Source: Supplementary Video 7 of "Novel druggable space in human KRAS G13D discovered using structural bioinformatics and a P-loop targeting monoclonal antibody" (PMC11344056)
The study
The authors study the G13D mutant of the small GTPase KRAS by X-ray crystallography, make a monoclonal antibody (4B8) against its P-loop region, and test the antibody on HCT 116 cells, a human colorectal cancer line carrying KRAS G13D.

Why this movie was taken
It belongs to the imaging of antibody in cells. Per the methods, cells were given Alexa Fluor 488-labelled 4B8 (10 µg/ml) and pHrodo Red dextran (75 µg/ml, macropinocytosis marker) for 24 h, washed, stained with Hoechst 33342 (DNA) and CellMask Deep Red (plasma membrane), and imaged at once on a Zeiss LSM 980 with Airyscan 2 (about 120 nm resolution). The frames carry no colour key; the likely assignment is blue Hoechst, green antibody, red dextran, magenta CellMask. Single panel. The red arrow and tilted box are an overlay with coloured traces, apparently intensity profiles of each channel along the line. Printed clock from 0 to 139 s; scale bar 10 µm.

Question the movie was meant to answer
Where is the antibody signal in the cells, and how does it relate over time to the dextran and membrane signals?

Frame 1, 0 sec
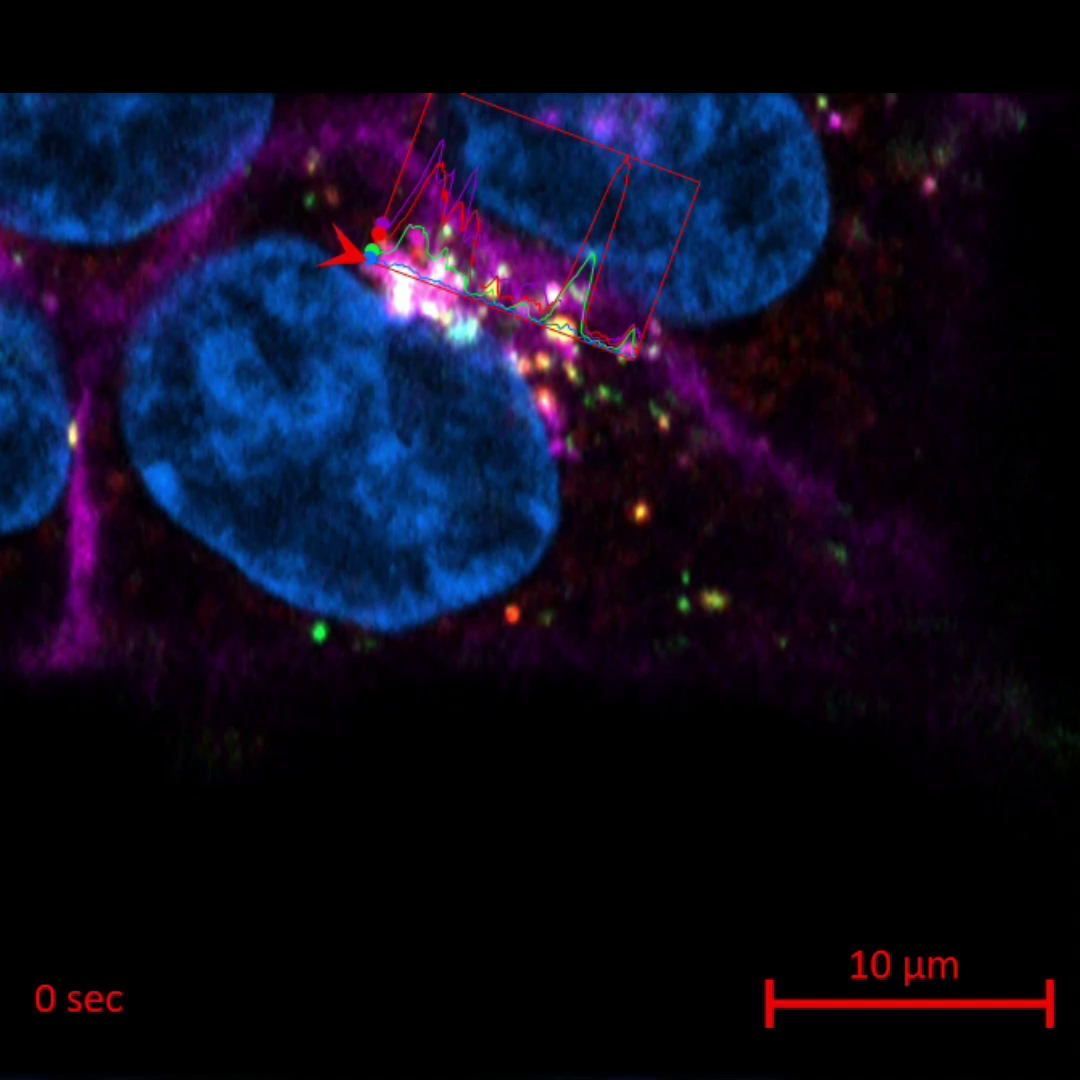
These HCT 116 cells carry KRAS G13D, a mutant GTPase that works mainly on the cytosolic face of the plasma membrane. In other cells, oncogenic RAS drives macropinocytosis: ruffles close over fluid, and the resulting vesicles acidify as they mature toward lysosomes, often moving inward along microtubules. An intact antibody cannot readily cross a membrane, so 4B8 probably enters by such uptake. Dextran reports that route, and because pHrodo brightens at low pH, it favours acidified compartments; the antibody's dye is much less pH-sensitive. The movie asks which compartments hold 4B8 and whether it travels with dextran and membrane.

After 24 h of loading, the central cell has already internalised antibody. Assuming the likely channel assignment, 4B8, dextran and CellMask overlap in a dense cluster against one side of the interphase nucleus, probably late endosomes and lysosomes. Along the profile, a strong antibody peak coincides with a dextran peak at a discrete vesicle. Peripheral puncta are mixed: some carry both cargoes, others mainly antibody or mainly dextran, suggesting different maturity or separate entry routes. CellMask-labelled cell borders show little continuous antibody, and the nuclear interior lacks distinct antibody puncta. Overlap alone cannot show whether any 4B8 has escaped into the cytosol, where KRAS is accessible.

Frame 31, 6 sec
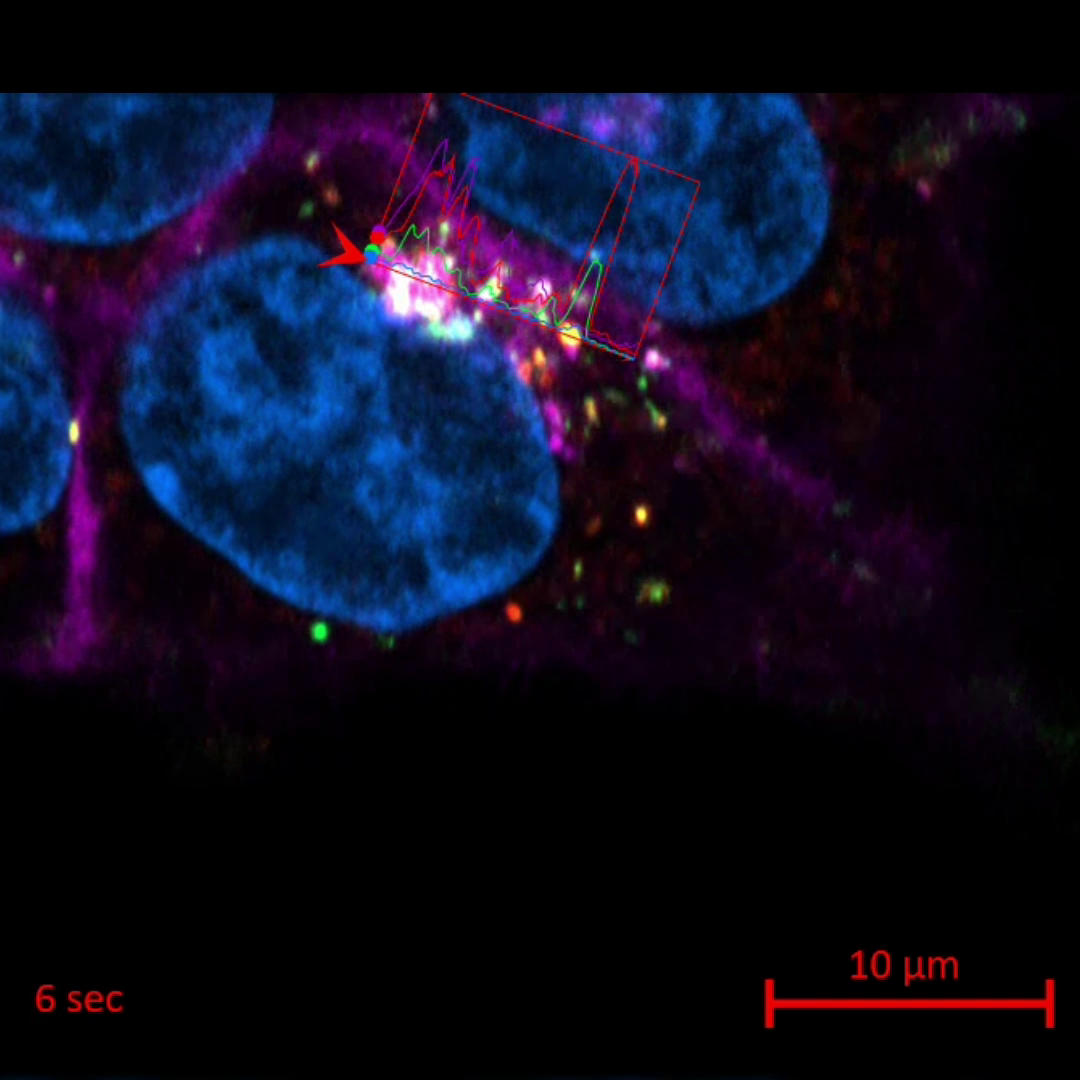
Antibody-carrying vesicles are being actively sorted and moved, while the perinuclear store stays in place. In the peripheral cytoplasm, a vesicle or tight vesicle group with mixed antibody and dextran signal, apparently the same one throughout, shifts about 2 µm toward the nucleus over 6 s. That steady movement of roughly 0.3–0.4 µm/s probably reflects dynein pulling along a microtubule, although no cytoskeletal marker confirms this. Nearby antibody-rich puncta become hard to follow; fusion, crossing or leaving focus could explain this.

The profiled vesicle creeps only a few tenths of a micrometre, but its 4B8 and dextran peaks shift together, strengthening the case for a shared compartment. The small peak at the line's far end disappears, most simply because that vesicle leaves the line. By contrast, the antibody-rich punctum beside the nucleus and the nearby dextran-rich one barely move, suggesting tethering or pausing. The antibody remains mainly punctate, with no visible burst into the cytosol.

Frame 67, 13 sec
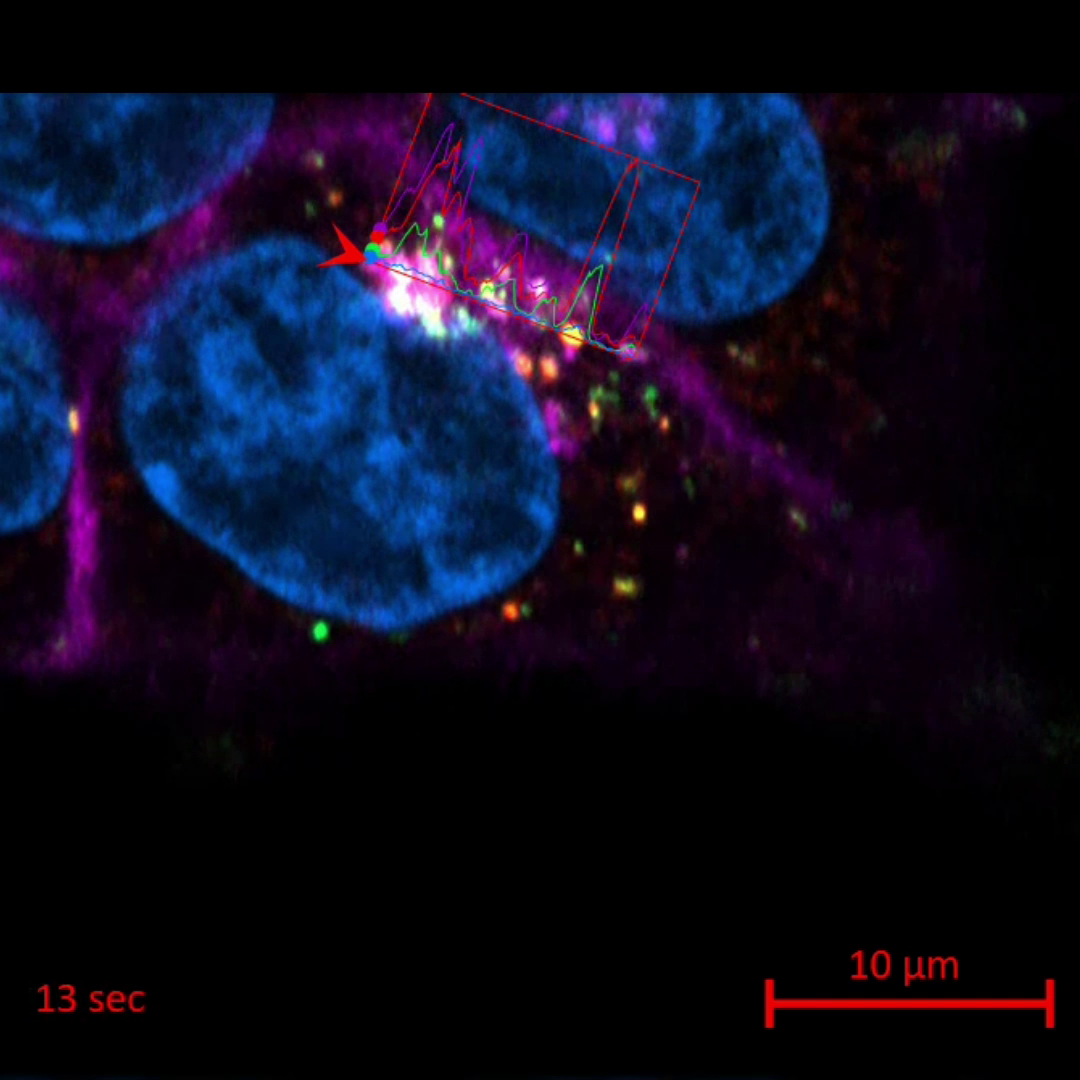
The endosomes now show stop-and-go, two-way traffic, as expected for vesicles whose dynein and kinesin motors alternate with tethering or pausing. The mixed antibody–dextran vesicle that probably made the earlier inward run stays nearly still until about 10 s, then covers roughly 1 µm toward the nucleus in the next 3 s, so its transport is episodic rather than steady. Meanwhile, a dim, initially dextran-rich vesicle travels about 2 µm away from the nucleus, mostly within 4 s, then halts beside a bright double-labelled vesicle. The two remain distinct: they meet without visible fusion. The newcomer's stronger antibody signal could reflect added cargo or simply better focus.

A CellMask-rich vesicle slides inward onto the far end of the profile, raising a membrane peak there; this supports vesicle movement as the cause of changes at that end. The main 4B8–dextran peak persists. Antibody still moves as puncta, with no evident cytosolic release.

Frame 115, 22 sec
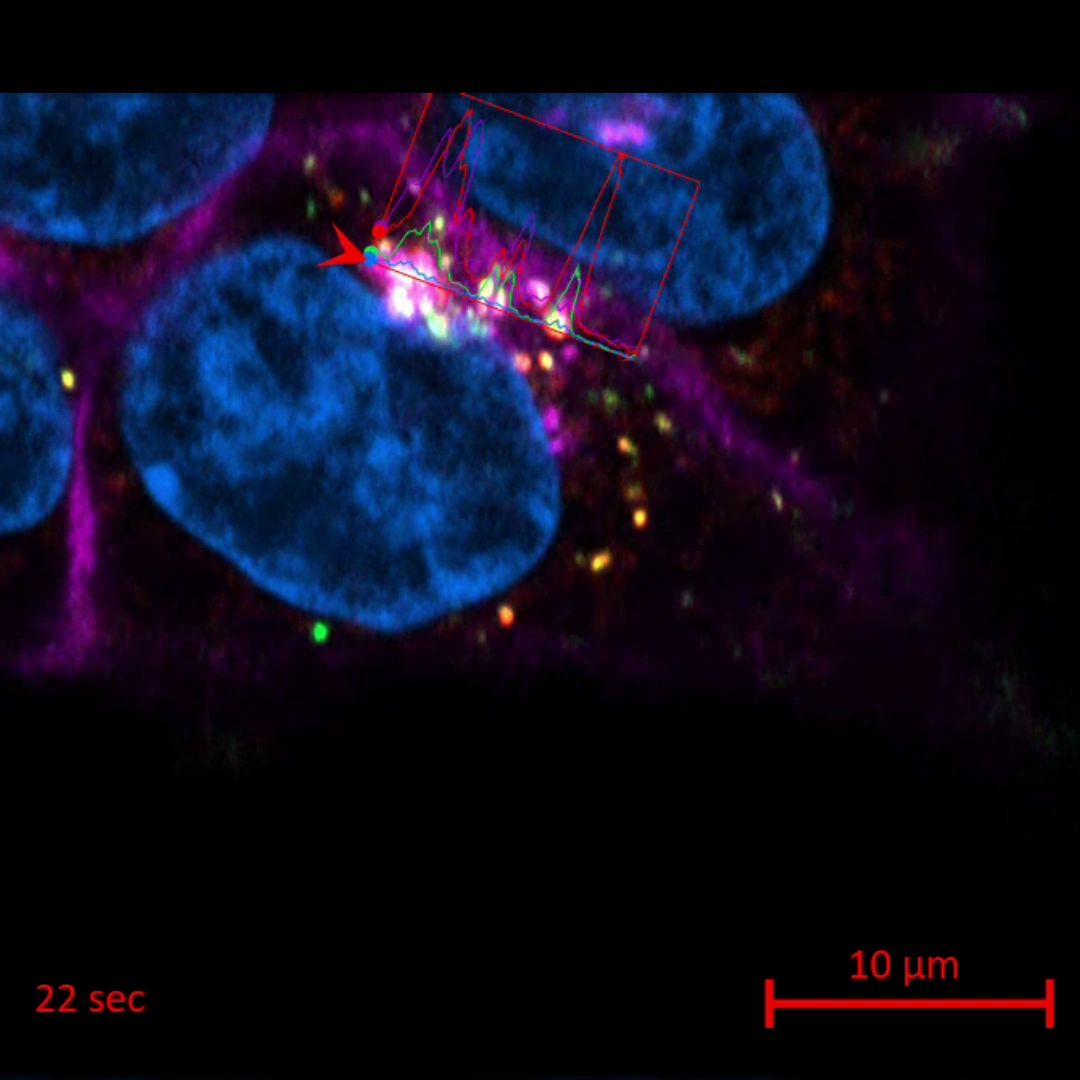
Peripheral endosomes appear to share transport routes. A vesicle carrying both 4B8 and dextran moves about 1.6 µm away from the nuclear side and stops in line with the double-labelled pair formed earlier, on a path near that of the previous outward traveller. Two such runs suggest a common microtubule, with kinesin probably pulling outward, though no track is labelled. The three vesicles queue without visible fusion.

Opposite traffic continues: the mixed vesicle that ran inward earlier gains roughly another 1.3 µm, mostly by 17 s, then stalls. In the neighbouring cell, a double-labelled vesicle slides about 1.5 µm along the lateral border, so co-transport is not peculiar to one cell.

The profiled vesicle edges about 0.7 µm toward the perinuclear store in two steps, by 16 s and again after 20 s; its 4B8 and dextran peaks again shift together, strongly supporting one compartment. The far-end CellMask peak fades, as expected if that vesicle left the line or focus. The antibody-rich punctum by the nucleus remains parked, and 4B8 stays punctate.

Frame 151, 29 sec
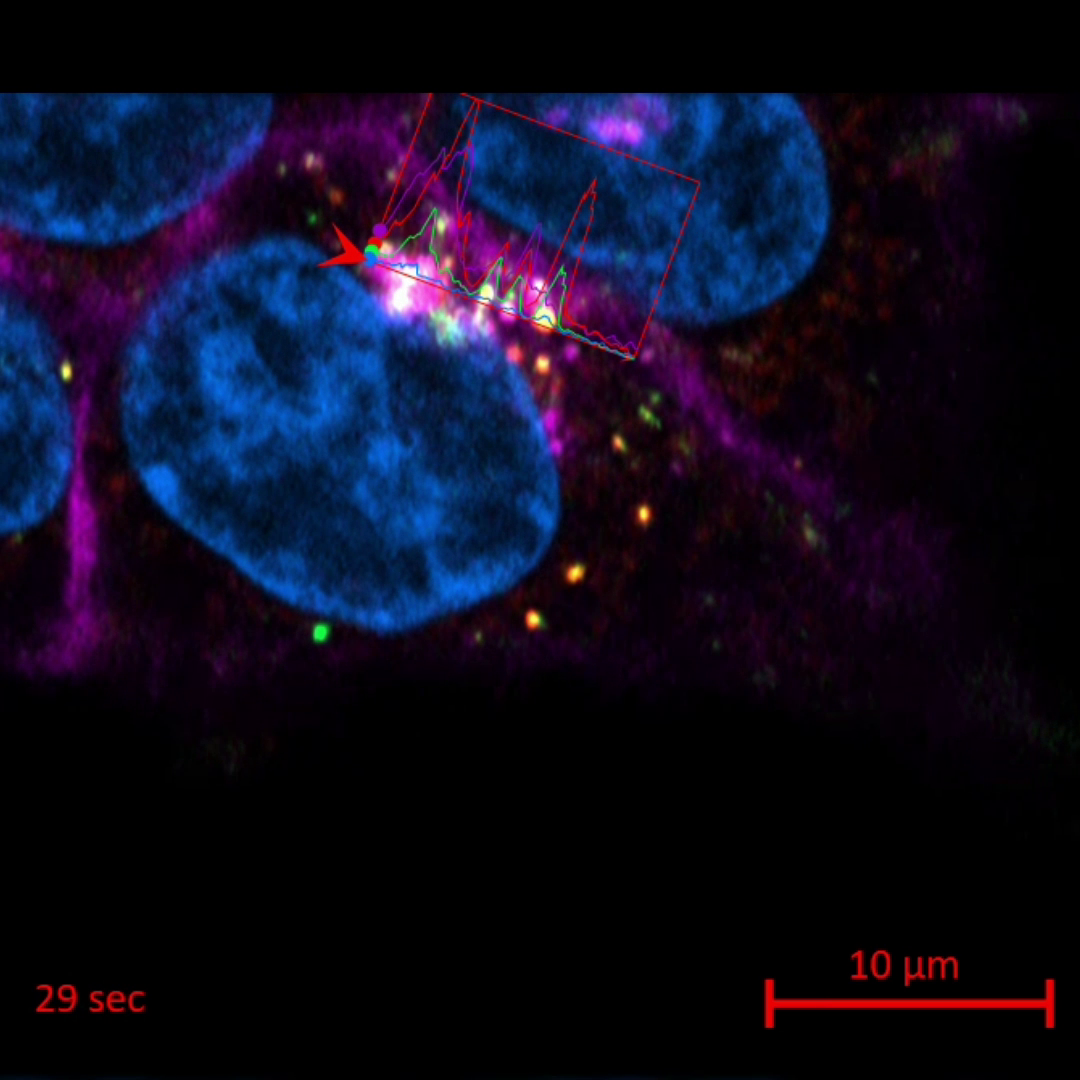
Two peripheral endosomes now converge, showing that the same patch of cytoplasm supports traffic in both directions. The mixed vesicle that earlier ran inward slides about another 1 µm toward the nuclear side, while a dextran-rich vesicle at the nuclear edge, previously almost still, moves about 1 µm away from it; the gap between them narrows from about 4 to 2.3 µm. An antibody spot like the one that hovered beside the outward-moving vesicle on and off from 8 s sits directly against it from about 24 s and travels with it. Docking, the start of fusion or an antibody-rich subdomain could explain this; sequential channel capture could offset the signals too, so mixing of contents is not shown.

The queue loses its dim middle vesicle by about 24 s, through departure, loss of focus or fusion with its bright neighbour, which barely moves. Antibody in peripheral puncta drops by nearly a third while dextran there changes less; the juxtanuclear punctum keeps its brightness, so uniform bleaching is unlikely and vesicles leaving focus are the simplest cause. The profiled vesicle advances roughly 0.5 µm toward the perinuclear store in small steps, with 4B8 and dextran peaks still moving together. No cytosolic release is evident.

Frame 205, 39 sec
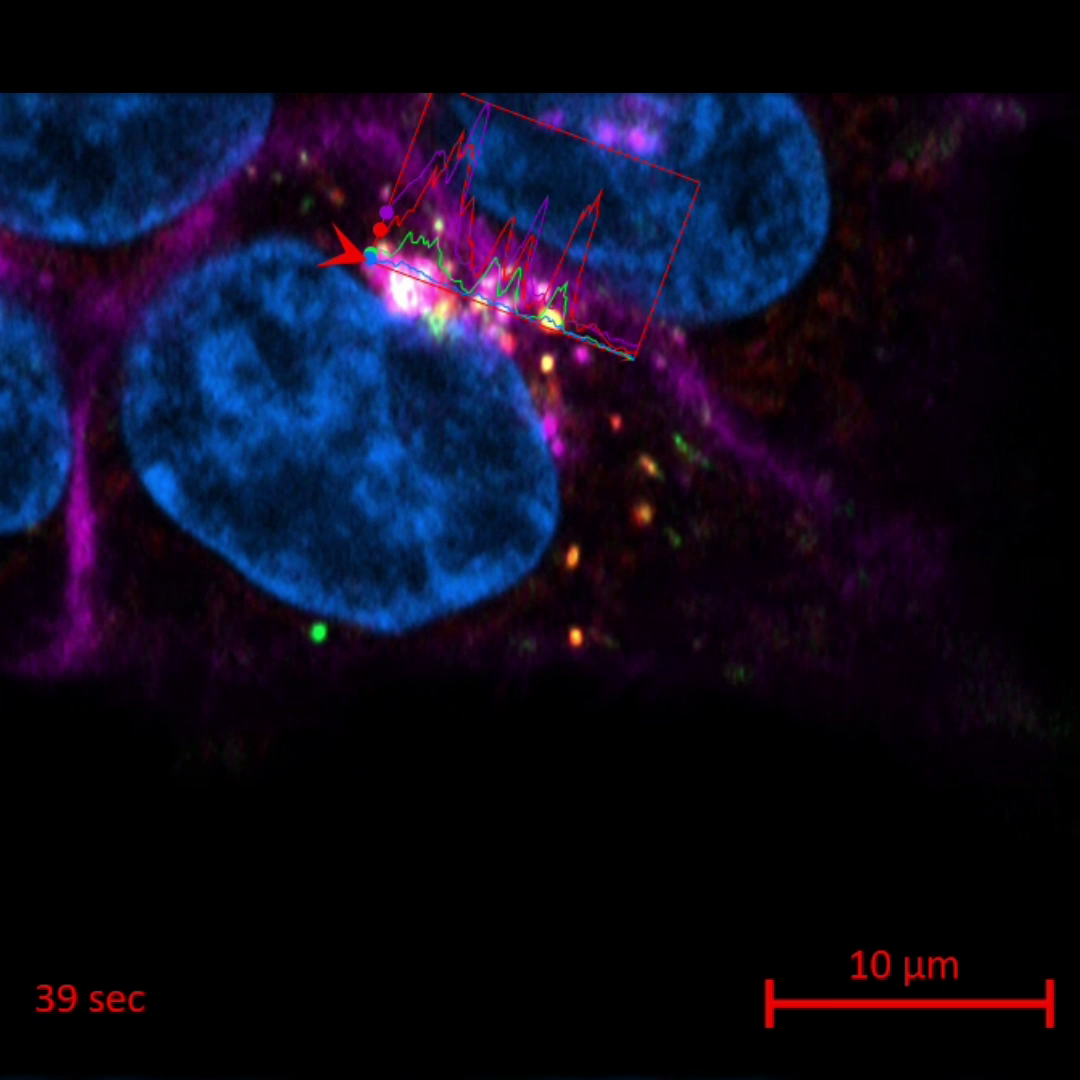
The converging endosomes never meet. Their gap stays above about 2 µm and then widens to nearly 3 µm, so the approach looks like independent traffic rather than a delivery. The mixed vesicle shifts about 0.7 µm outward by 32 s and then drifts back toward the nucleus, while the other continues about 1.7 µm away from the nuclear edge. Antibody and dextran stay together on this outward vesicle for the whole run, favouring one compartment or stable docking over chance overlap.

The queue also proves temporary: one double-labelled member sits still until about 36 s, then runs roughly 1.3 µm outward toward its stationary neighbour, probably after release from a tether or a kinesin switching on. An elongated, antibody-rich, dextran-poor structure apparently moves about 1.6 µm toward the cell border, consistent with separate or less acidic antibody carriers.

The profiled vesicle reverses only about 0.3 µm, its paired 4B8 and dextran peaks persisting. The juxtanuclear punctum remains parked, with no evident cytosolic release.

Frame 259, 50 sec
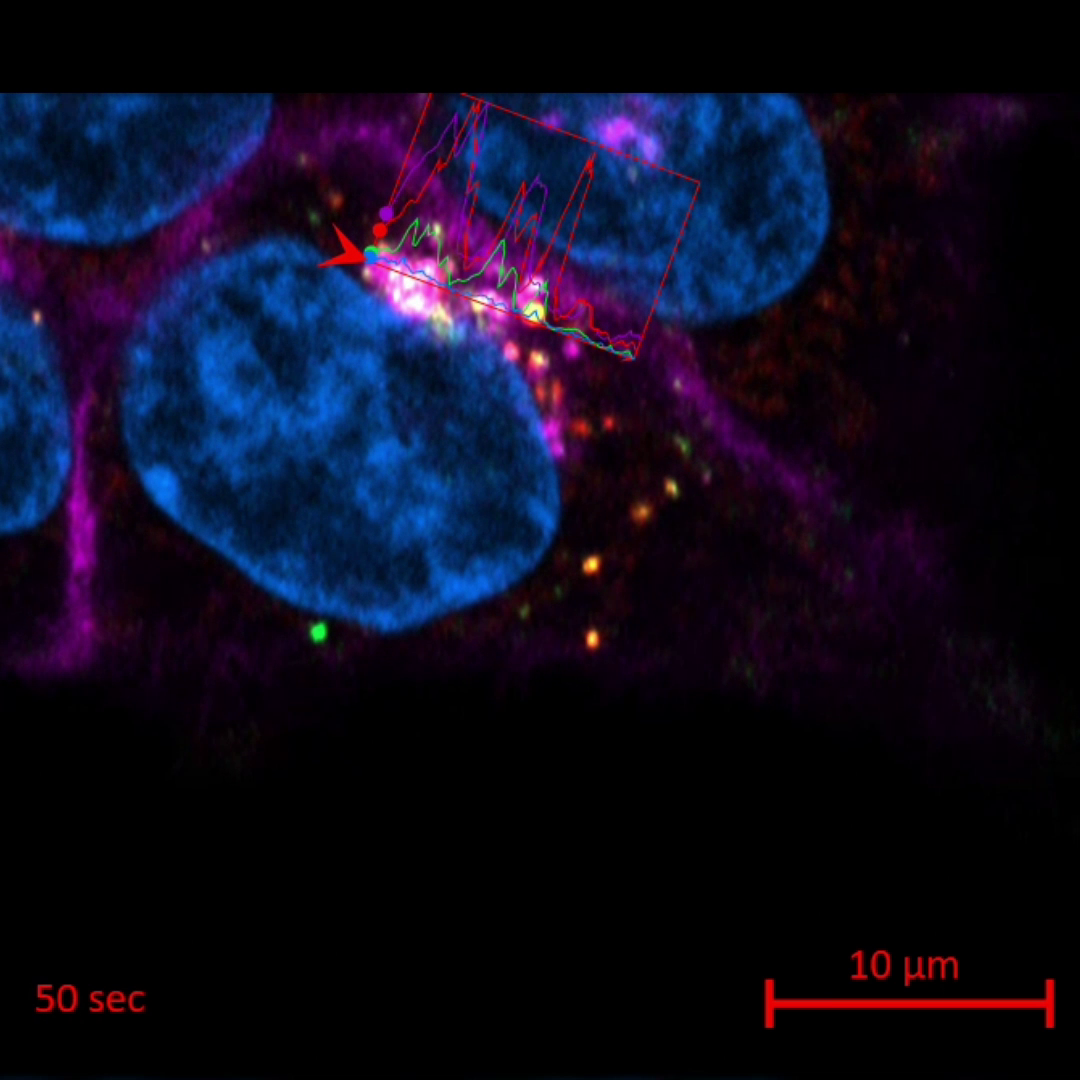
Endosomes carrying both cargoes keep moving in short, independent bursts. The mixed vesicle that began running outward at about 36 s goes roughly another 1.2 µm, mostly between 41 and 43 s, then parks beside its stationary neighbour; the two stay separate. Another double-labelled vesicle near the nuclear edge pauses until about 44 s, then steps about 0.6 µm outward, while one nearer the free edge creeps a similar distance. An antibody-rich, dextran-poor carrier travels about 2 µm outward in 4 s, fast enough to suggest kinesin transport, then is lost, probably out of focus.

The profiled vesicle resumes its approach to the perinuclear store by about 0.7 µm, and its 4B8 and dextran peaks shift equally. The strong CellMask peak lies over a micrometre away. Because CellMask was added only after the 24 h loading, this vesicle probably holds older cargo with little newly internalised membrane. The juxtanuclear punctum stays parked, and no cytosolic release is evident.

